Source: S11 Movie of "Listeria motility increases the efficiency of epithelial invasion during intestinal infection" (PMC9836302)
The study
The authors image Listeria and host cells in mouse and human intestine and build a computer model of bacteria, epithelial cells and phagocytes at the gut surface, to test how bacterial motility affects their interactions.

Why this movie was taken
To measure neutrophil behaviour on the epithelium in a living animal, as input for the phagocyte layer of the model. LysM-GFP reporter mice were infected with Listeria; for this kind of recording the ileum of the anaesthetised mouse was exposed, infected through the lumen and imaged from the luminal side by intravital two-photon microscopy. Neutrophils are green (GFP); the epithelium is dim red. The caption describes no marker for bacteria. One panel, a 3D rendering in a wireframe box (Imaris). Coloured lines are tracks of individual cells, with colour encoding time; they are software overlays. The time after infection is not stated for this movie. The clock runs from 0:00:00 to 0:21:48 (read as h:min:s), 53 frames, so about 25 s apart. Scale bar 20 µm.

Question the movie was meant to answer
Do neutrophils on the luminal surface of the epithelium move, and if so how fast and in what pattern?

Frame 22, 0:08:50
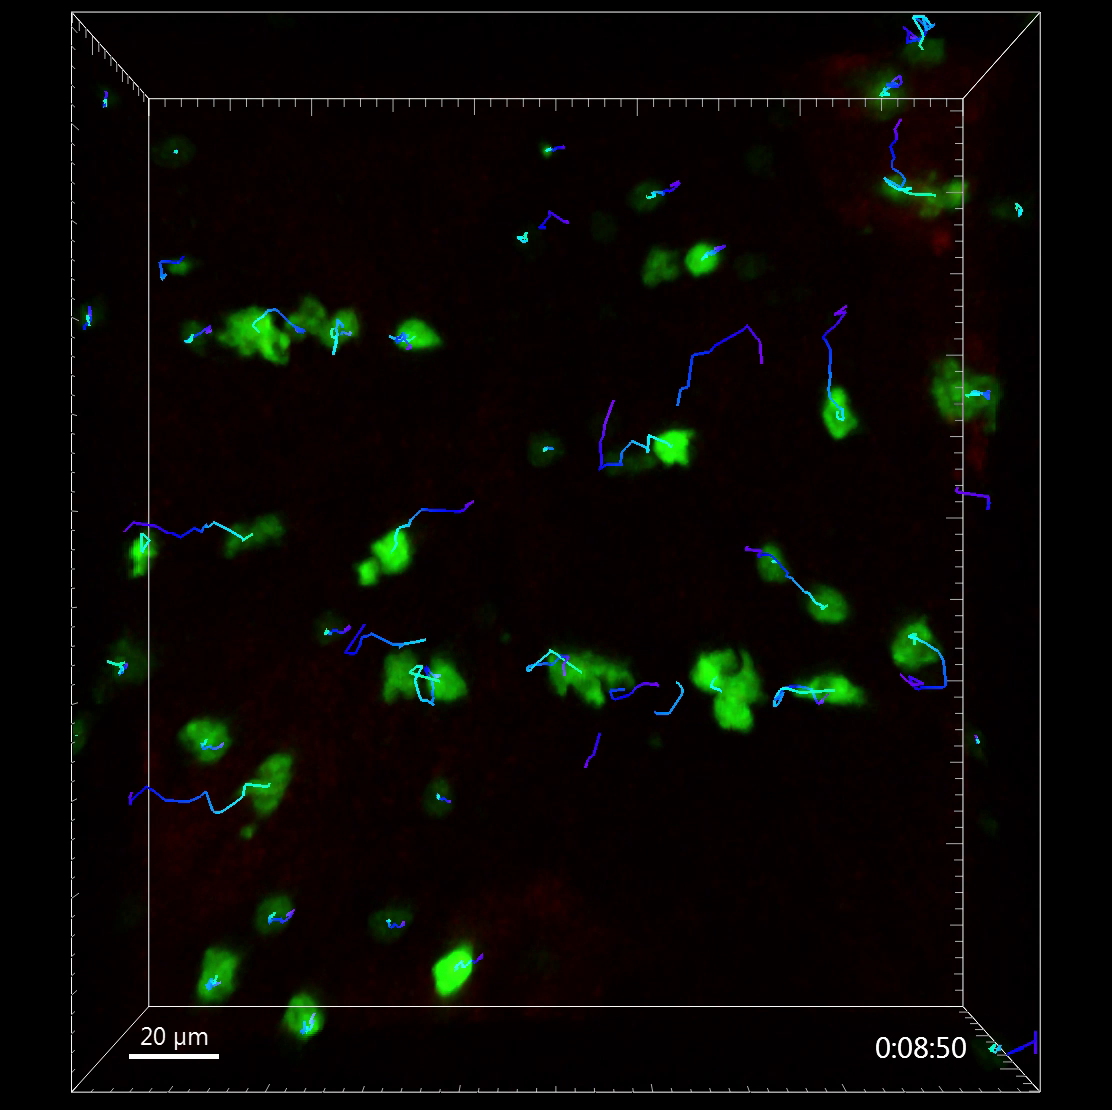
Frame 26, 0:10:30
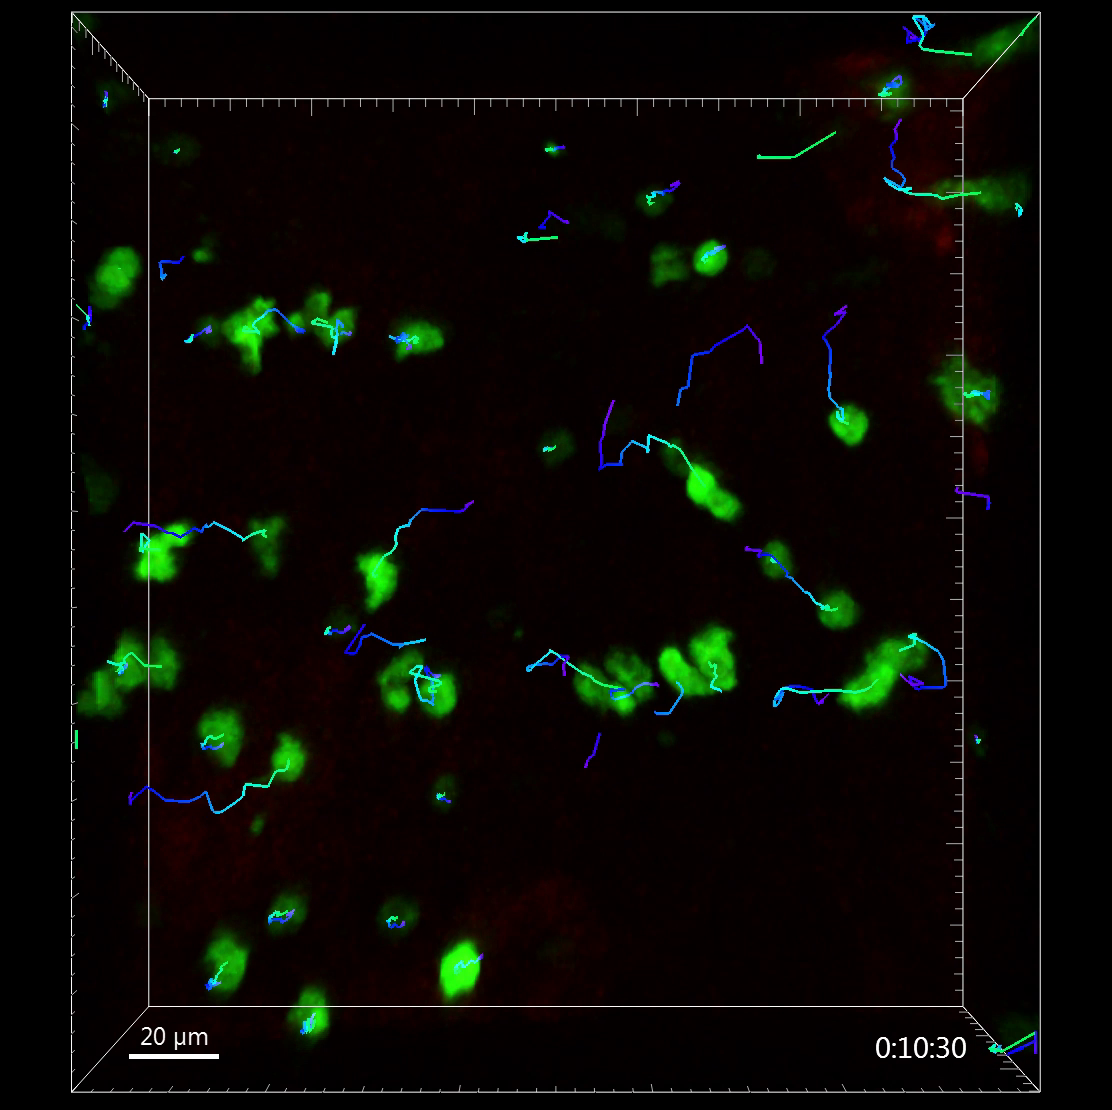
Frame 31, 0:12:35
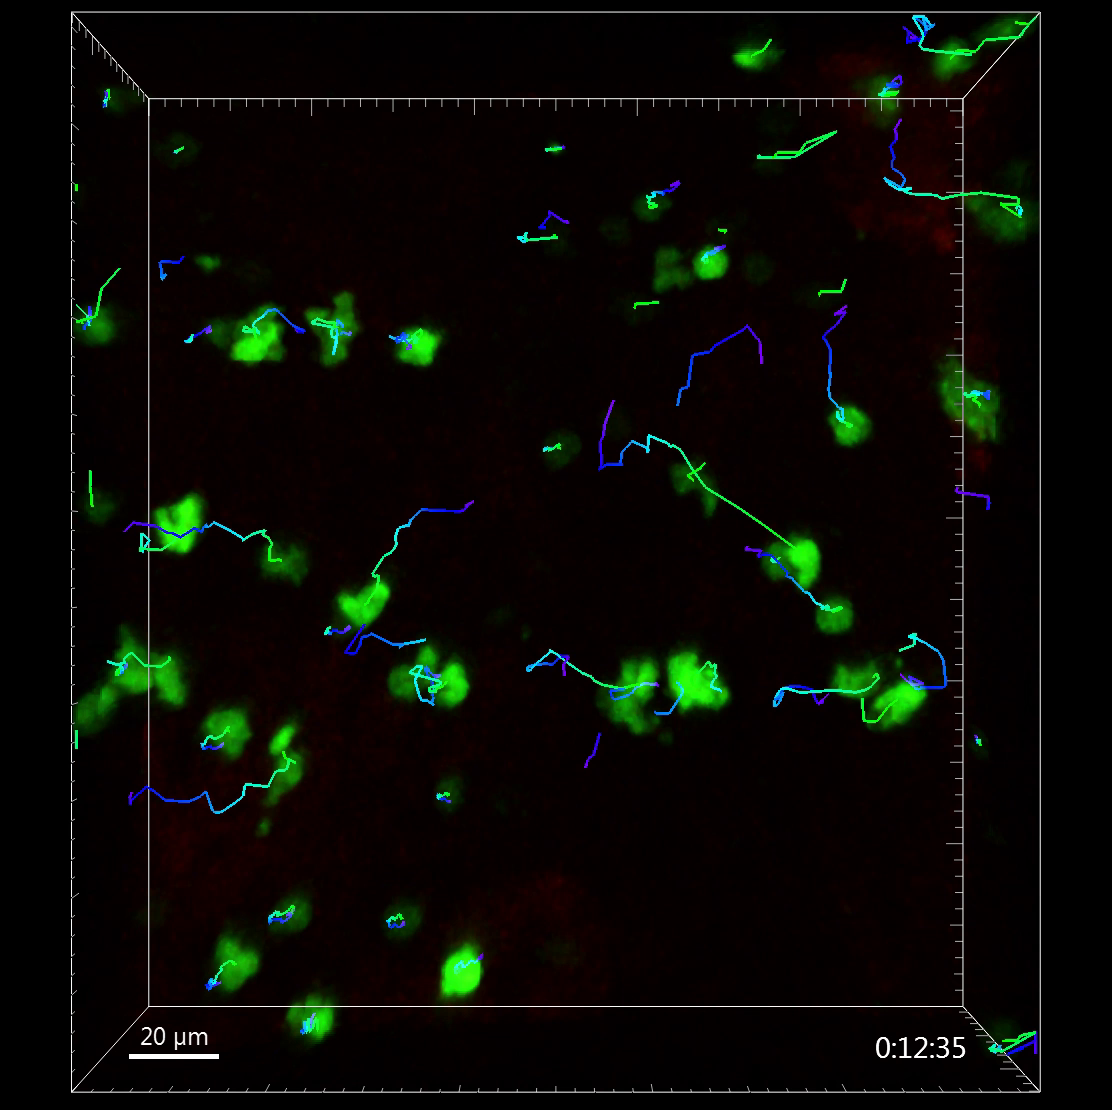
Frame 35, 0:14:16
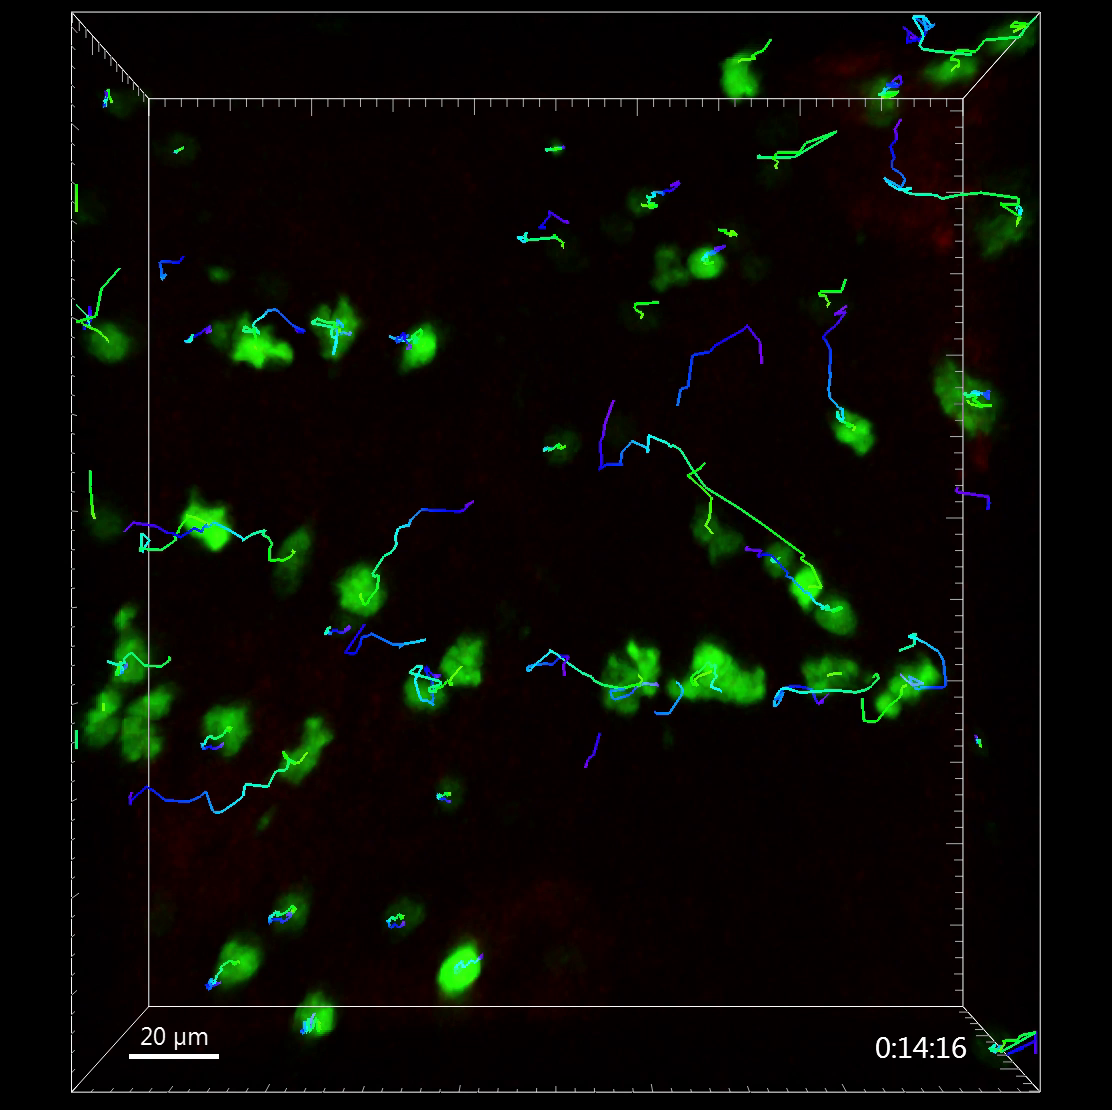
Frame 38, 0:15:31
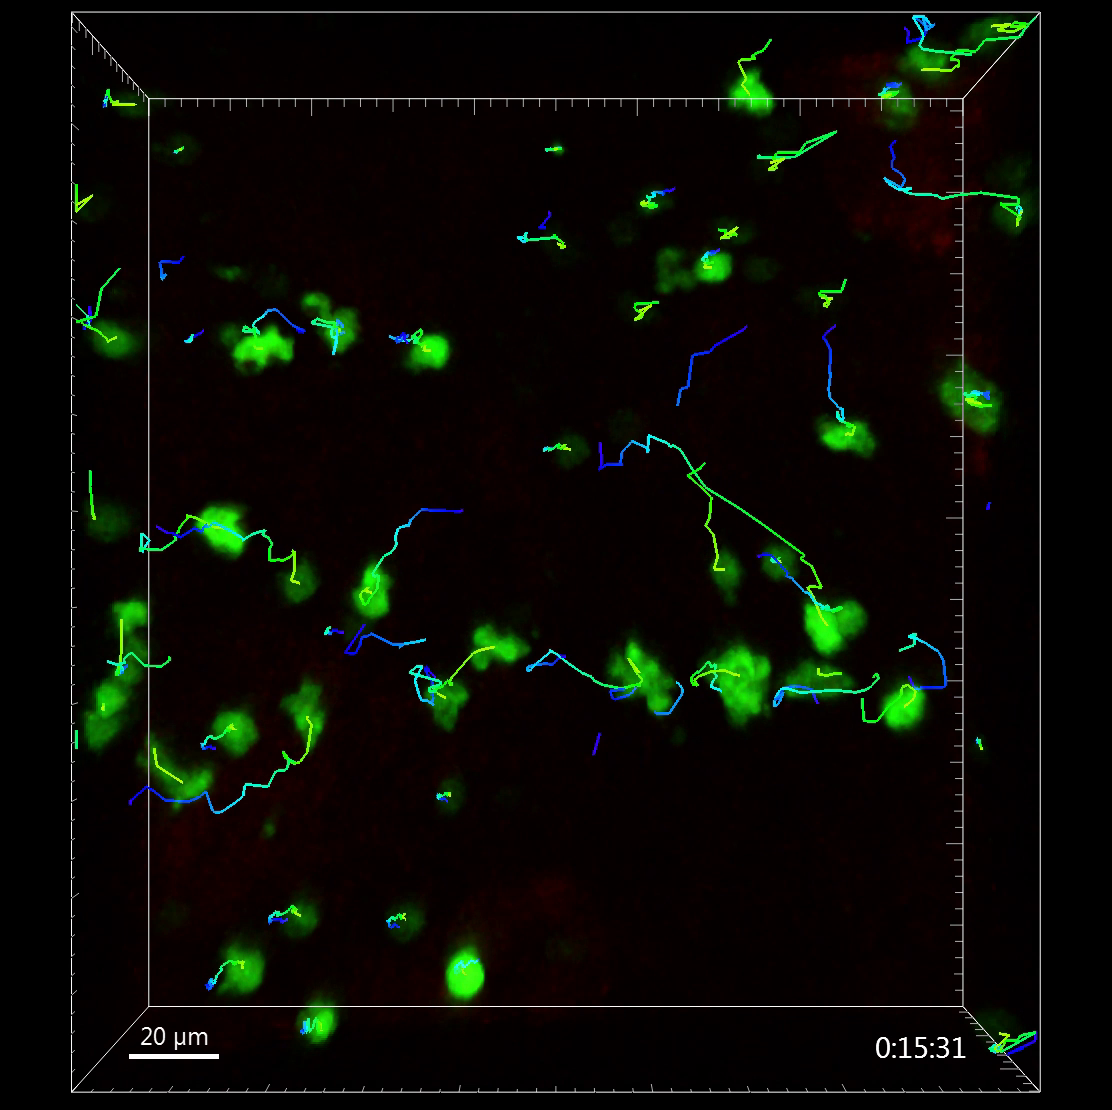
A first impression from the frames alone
Successive neutrophils advance along one corridor in the same direction, each reaching a site an earlier cell left. Seen: the notes describe the row filling by separate arrivals, but the movements also tile end to end. The neighbour pair left of the joined mass shifts toward the row around 8:50-10:30. A cell leaves the pair below and left of centre around 14:16-15:31 and settles near where that neighbour pair had been. The lower-left crawler then turns and runs toward the site that cell left, arriving by about 20:58. The late tracks together form one almost continuous curved route roughly 150 µm long, mostly travelled toward the row and against the slight opposite drift of the small stationary speck near the top. Inference: this could be a groove or villus edge, a deposited trail, or a relayed signal in which each departure or arrival cues the next cell. The delays of several minutes suit a persistent path better than one brief chemoattractant pulse. Tracks can swap identity where cells overlap, and few cells are involved.

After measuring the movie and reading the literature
Gut-surface neutrophils loosely share one narrow route
In one movie of infected mouse gut, 3 of 17 tracked moving neutrophils crossed a stretch another had used about 10 to 12 minutes earlier in roughly the same direction, but the amount of shared path is about what chance placement gives and cells on the main strip also move backwards.

The tests that would decide the cause could not be run: surface height, blind 3D retracking and signal blockade need the raw stack or new experiments. The main test that could be run mostly went against the claim. Among 17 motile tracks, 41 of 366 moving positions (11%) lay on another cell's earlier moving path, against 8% after random placement or rotation about the start (p about 0.2); rotation about the midpoint gave 6% (p about 0.01).

What is seen is more modest. I removed the coloured track lines and plotted GFP along the proposed strip over time. The named moves are separate ridges, so the route was not made by one swapped software track. The neighbour pair moves towards the row; one cell leaves the pair below and left of centre and settles near that vacated place; the lower-left crawler makes a second run but stops beside the pair, roughly one cell width short. So 1 of 2 claimed arrivals fits well. Frames also show an unlisted cell retracing part of the crawler's early path about 12 min later. In all, 3 of 17 tracks follow part of an earlier track in roughly the same direction, 2 of them in this strip.

Direction agreement on the overlaps beats chance (p about 0.02), but it rests on four pairs. Some corridor tracks were drawn on the strip's centre line, which favours agreement, and the strip was chosen after seeing it. Movement there is also two-way: forward and backward steps nearly balance over most of its length, and early frames are mainly backward, with about 4 µm of tissue motion mixed in. A relay fits poorly, because crawler, departing cell and a third cell restart together at frames 32-35. Unguided simulated phagocytes from the paper also give some aligned successions, in a smaller share of pairs, and more overlap at higher density.

I favour passive channelling in a thin uneven space, at about even odds, with chance the main rival. The source says the cells crawl between epithelium and coverglass. No groove is visible under the row, so this is inference. A trail or opened path is untested and rests on two pairs.

The paper shows the recording in S9 Fig and pools motility in S10 Fig; I saw no test of shared routes. Architecture-guided paths and pioneer-trailer movement are known for confined neutrophils. Only the gut-surface setting is left as new, in one movie.

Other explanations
1. Chance tiling of persistent random walkers, about 35%. For: overlap p=0.22-0.23 in two nulls. The paper's unguided simulated phagocytes overlap more (27-40% of moving points, denser cells, rough scale) and gave 0-5 aligned pairs per 22-min window out of about 14-28. The route was picked after looking. Against: direction agreement p about 0.02, and 3 of 4 pairs aligned against a smaller share in simulation, though partly by how tracks were drawn.

2. Deposited trail or path opened by an earlier cell, about 6%. For: F after A and t38 after t20, 2 pairs not placed on the centre line. Against: nothing marks a trail, and a fixed groove predicts the same. Untested.

3. Relay, each departure or arrival cueing the next cell, about 4%. Against: A and P restart in the same frames, 32-35, not A after P's arrival at about frame 43. M restarts then too; t27 is fast and t6 speeds up, while t29 and t30 stay slow. A shared cue, small mechanical jolt or coincidence fits better. Untested.

4. Attraction to the cluster in the row, about 5%. Possible for P and the upper descender; backward moves are frequent. Not separated from the others.

5. Drift or identity swap as the whole cause: rejected. Drift is about 4 µm against 17-63 µm net displacement of the corridor tracks, and the ridges are continuous.

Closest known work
Nearest opened: PMC12889812 (preprint, passages). Neutrophils in zebrafish epithelium take paths set by epithelial architecture and dilate them; neutrophil-like cells confined in vitro have pioneers and less confined trailing cells. Same: path choice by tissue shape, leader and follower. Left as new: only the setting, gut luminal surface in a living mouse, and a lag of about 10-12 min in 3 pairs.

PMC9802210 (opened in passages): intravital imaging of neutrophils in mouse colon, swarming at wounds, LTB4-driven entry into the lumen. Same reporter and organ system; the passages read do not describe shared luminal routes.

Not opened, abstracts only: PMC12140350 (pioneer cells against a deformable interface), PMC10431708 (fibroblast tracks steering cancer cells), PMC10337893 (luminal neutrophils in Salmonella infection).

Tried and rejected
Drift as full cause: rejected. Red-channel registration failed on a script error and was not rerun, so drift rests on specks and near-still cells. Automatic tracking broke in the crowded row; corridor tracks were then set by hand and kymograph, approximate, not blind, and for N, M and R tied to the centre line. Simulation null differs in cell density and uses an approximate scale, 0.20 or 0.25 µm/px. Searches for neutrophil chemokine trails and LTB4 streaming gave no direct match.

